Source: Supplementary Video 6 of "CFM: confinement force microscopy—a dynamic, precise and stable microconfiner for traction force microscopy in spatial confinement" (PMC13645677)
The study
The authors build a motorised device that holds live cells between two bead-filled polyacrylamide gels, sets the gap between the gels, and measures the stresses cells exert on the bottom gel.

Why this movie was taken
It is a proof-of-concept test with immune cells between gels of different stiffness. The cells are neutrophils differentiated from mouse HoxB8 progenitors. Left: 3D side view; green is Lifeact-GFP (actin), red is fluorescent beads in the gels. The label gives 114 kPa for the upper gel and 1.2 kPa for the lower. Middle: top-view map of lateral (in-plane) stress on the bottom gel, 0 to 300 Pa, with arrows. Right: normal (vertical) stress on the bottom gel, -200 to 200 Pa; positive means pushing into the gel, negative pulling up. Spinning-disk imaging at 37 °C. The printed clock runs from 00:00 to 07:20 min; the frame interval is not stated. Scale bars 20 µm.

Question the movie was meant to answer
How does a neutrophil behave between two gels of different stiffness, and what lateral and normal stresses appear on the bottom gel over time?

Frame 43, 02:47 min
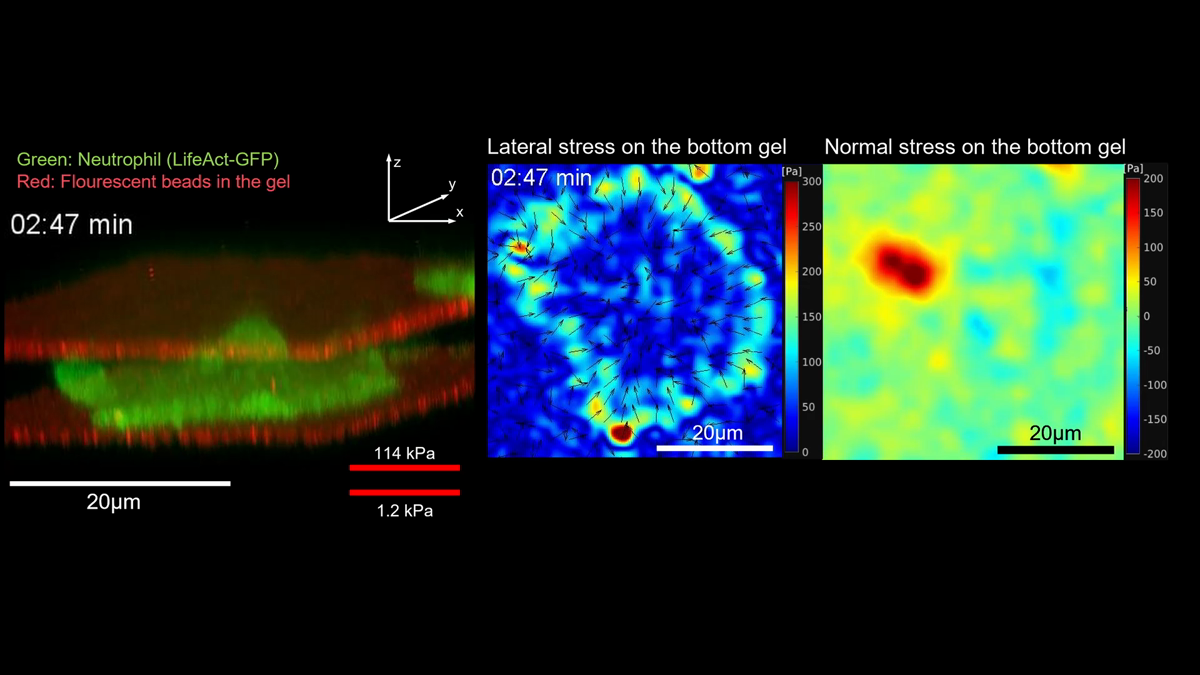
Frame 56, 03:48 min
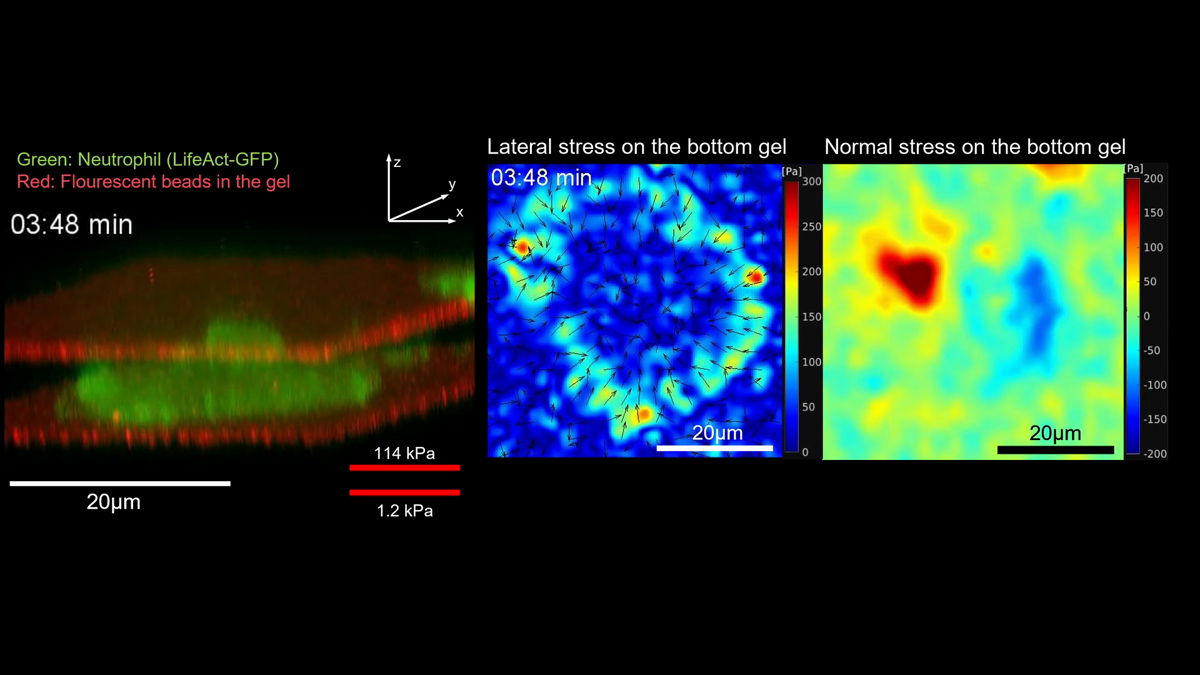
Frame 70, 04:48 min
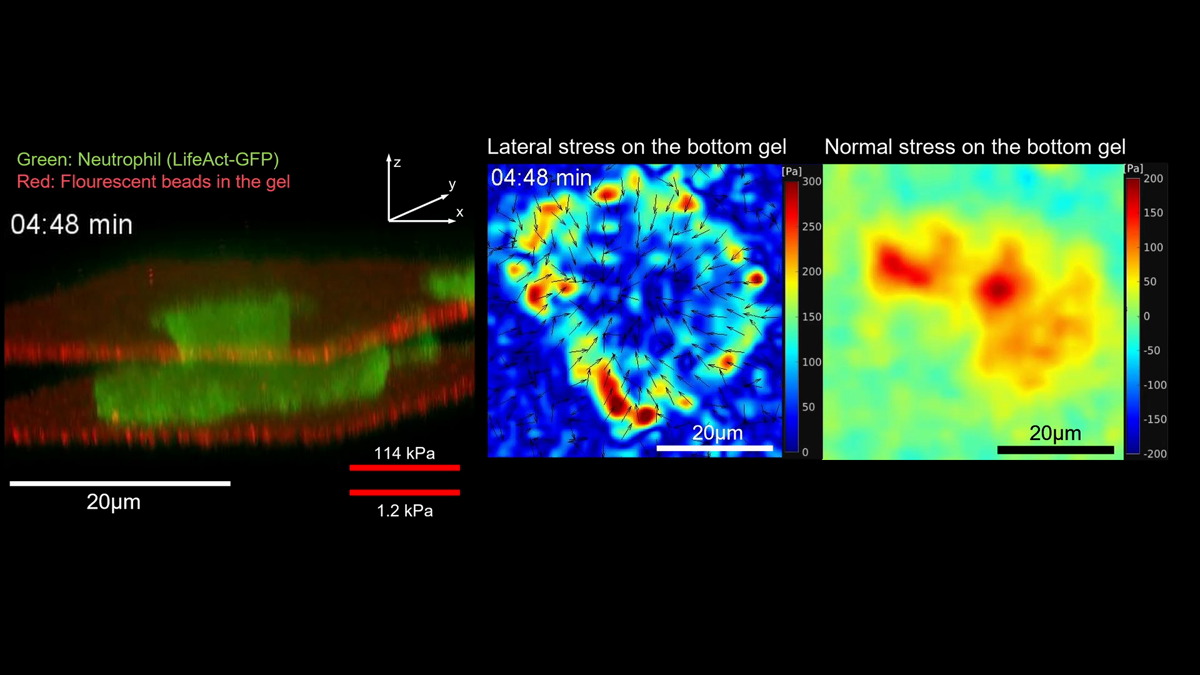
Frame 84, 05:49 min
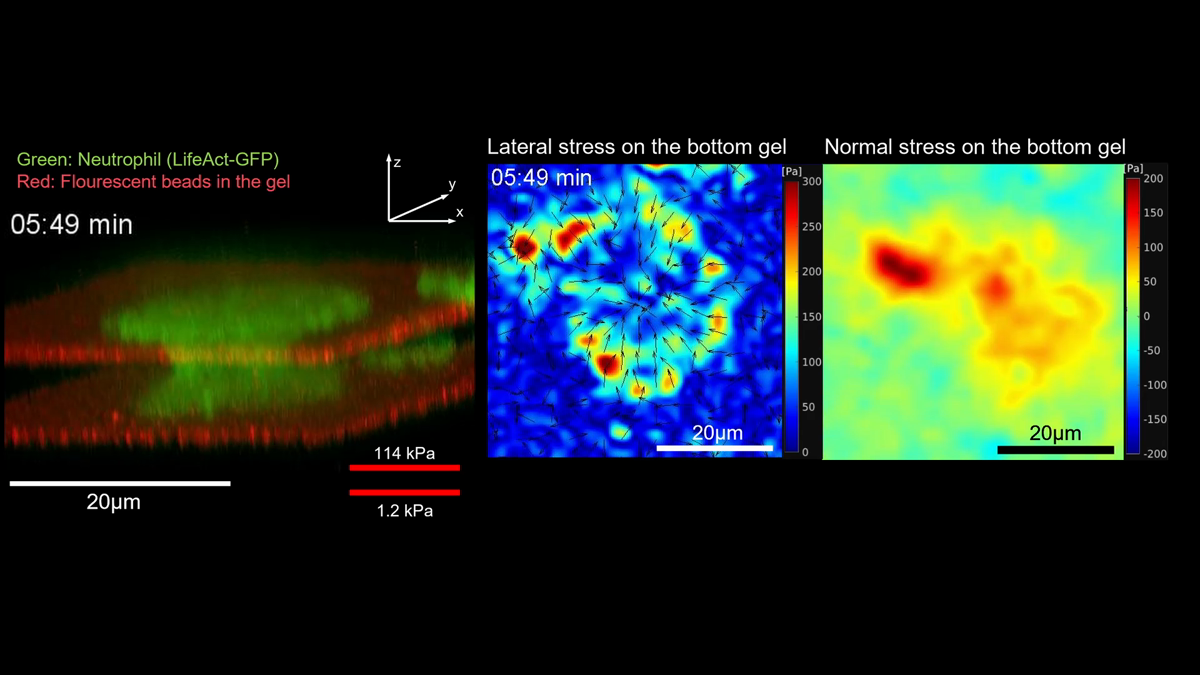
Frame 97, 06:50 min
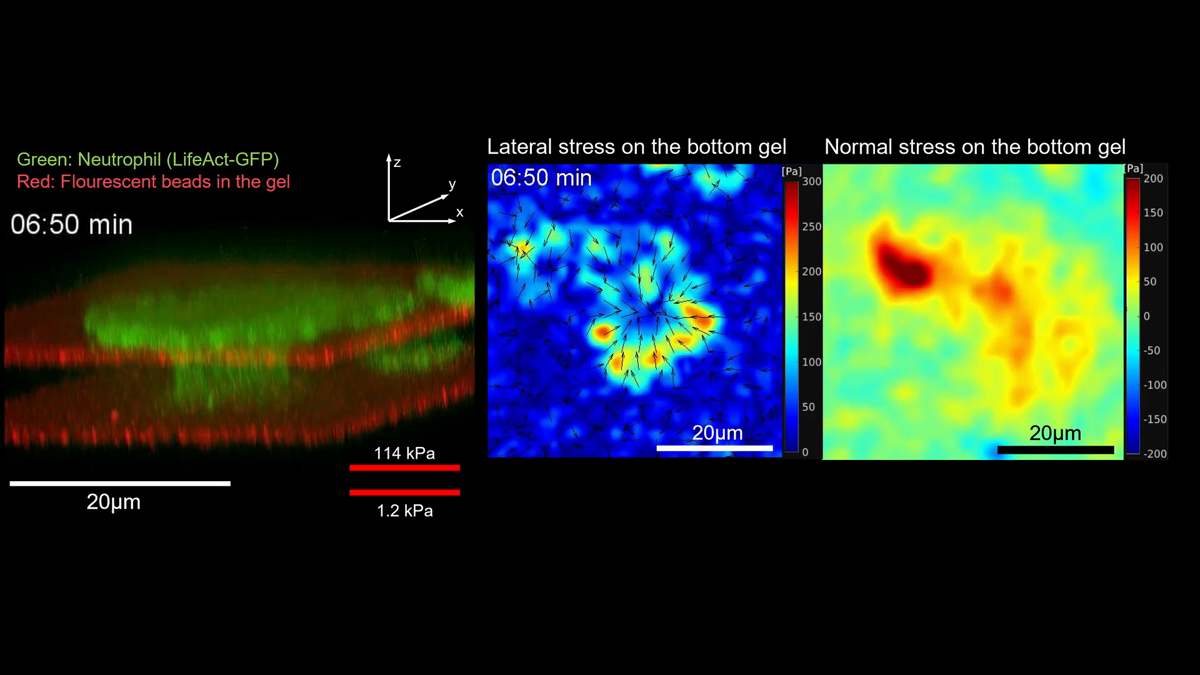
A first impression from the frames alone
Commitment to the ceiling starts with the switch from pulling to pushing on the floor, after weaker ceiling lobes had come and gone. Seen: ceiling-side actin domes grow at 01:46 and 02:47 but have shrunk by 02:01 and 03:32, with no broad push on the floor at those times. At 03:48 the lobe becomes flat-topped, at 04:03 it is taller and sharp-sided, and it then expands without collapsing. In the same 03:48-04:03 step, floor stress changes from about -100 Pa upward pull to a broad 50-100 Pa push. Inference: a lasting hold or wedge at the ceiling may need the cell to brace against the floor, so the sign change may mark the commitment to transfer. Against a simple rule, the lobe at 00:00 coexisted with a broad push and still disappeared. The repeated actin image at 04:18 also limits timing.

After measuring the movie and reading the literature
Sudden pull-to-push switch is probably a measurement jump
In one neutrophil crossing from a soft floor to a stiff ceiling, the vertical stress map flips from pull to push in a single step, but the sideways stress barely changes and the push stays where the cell has already left, so the flip is more likely a measurement artefact than a decision by the cell.

The decisive test, re-registering the raw bead images, cannot be run here, and a search for two processing batches found no clean splice. The conclusion is therefore a judgement about one switch in one cell.

A neutrophil spread on a soft floor touches a much stiffer ceiling several times, then transfers. The first reader proposed that commitment begins when it stops pulling up on the floor and starts pushing down. The pictures do show this order. Ceiling actin rises and falls, then grows: 1674 pixels at 01:46, 868 at 02:01, 2848 at 03:48, 4124 at 04:03, 19286 at the end. Central floor stress slides from +58 to -38 Pa and is +65 Pa one sample later. The side view is oblique, so the lobe is probably a spreading contact patch (inference).

The flip does not look like ordinary cell mechanics. The normal map changes by 58 Pa RMS against 17.8 ± 4.0 in the other 28 steps; the lateral map changes normally. Central stress, the off-centre hot spot, background and noise each make their largest change in that same step. The change largely restores the opening pattern (correlation 0.92). The push then stays as the cell leaves: along the vacated right rim lateral stress falls from 101 to 18 Pa, but normal stress only from 40 to 30 Pa.

Decoded lateral stress follows the published curve up to 04:48 at r = 0.99, so decoding works; normal stress follows at only 0.54 to 0.60. The published trace may be unsigned, so its lack of a jump is weak evidence. Its fall to about 15-21 Pa at 6-7 min, when the movie's occupied centre reads 62-77 Pa, is harder to reconcile.

Against an artefact: the step is footprint-shaped, believable in size and coincides with the lasting lobe. A real pressure change is not excluded. Sudden large device motion is unlikely, because the rendered gap narrows smoothly. The lateral background did not change, so a vertical-only registration error is the likeliest cause (inference from Methods), untested.

Even if the stress were real, the bracing rule fails within this cell: 3 of 5 earlier lobe drops began under a broad floor push, and seven rises began near zero or under pull. The only other transfer movie opened has no stress map.

Verdict: sequence seen; commitment reading not supported; artefact about 70%. Unstable ceiling probes before lasting spreading are seen in this one cell. The movie's normal map should not be read as the published normal-stress curve.

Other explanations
A. Bracing against the floor as the cell commits (first reader): about 8%. For: same 15 s step as a larger lobe, in 1 of 1 lasting lobe. Against: of 5 lobe-area drops before 04:03, 3 began with the floor under broad push (47-59 Pa), 1 near zero (8 Pa) and 1 under pull (-22 Pa); seven rises began near zero or under pull. So push neither protected lobes nor was needed for growth. Needed tests, not possible here: more cells, top-gel force, inhibitors.

B. Real vertical-load change without that causal role (pressure pulse, thickening): about 15%. For: footprint-shaped difference map. Against: ordinary lateral change, hot spot, background and noise change together, push outlasts contact. A non-adherent cell could press without lateral traction; the side view shows only a narrowing pillar reaching the floor, but Lifeact is not a membrane marker, so this is not excluded.

C. Device motion: about 5%. The rendered gap narrows smoothly from 88.8 to 81.9 px (about 0.6 µm if z has the x scale), 84.9 to 84.4 px at the step. This argues against a sudden large gap change, not a small one; slow drift could feed the slide.

D. Colour scale or unsuitable frame choice: about 2%. Values are constant within holds and lateral decoding is validated.

E. Repeated actin picture: one interval of timing doubt; does not explain the stress jump.

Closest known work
Nearest opened: PMC13645677 (source). Same cell, transfer, lateral peak and late force drop; what it lacks is the signed pull-to-push jump, which I judge probably artefactual, so little is left as new: failed ceiling probes in one cell and a mismatch between the movie map and the plotted normal stress.
PMC12307229 (opened, passages): confined dendritic cells push outward with a central actin pool, measured by beads in agarose; no transfer between gels.
PMC10330213 (opened, passages): human neutrophils exert in-plane and out-of-plane tractions on one surface; no ceiling.
PMC11643633 (opened, passages): neutrophils and T cells durotax in-plane between gels, myosin II dependent; no floor-to-ceiling transfer in passages read.
PMC12889812, PMC3762859, PMC7538907: search openings only, not opened.

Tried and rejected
Automatic footprints per time point were unstable (about 800 to 1600 µm²) and replaced by a fixed one. The two-batch background test did not show a clean splice. The side-view bead row showed no floor step, but may lie away from the cell. Lateral background did not change, against a regularisation change shared by both components. Video 3 was measured as a continuity baseline but held and blended frames make it weak. Video 2 has no stress map in the frames viewed, so it could not serve as a device-step control. Forces in nN from my maps are not used as absolute evidence: my footprint, about 1590 µm² from the map scale bar, is nearly twice the roughly 855 µm² implied by the published opening force over stress (65 nN / 76 Pa), so the scale or mask differs; Pa values do not depend on this.

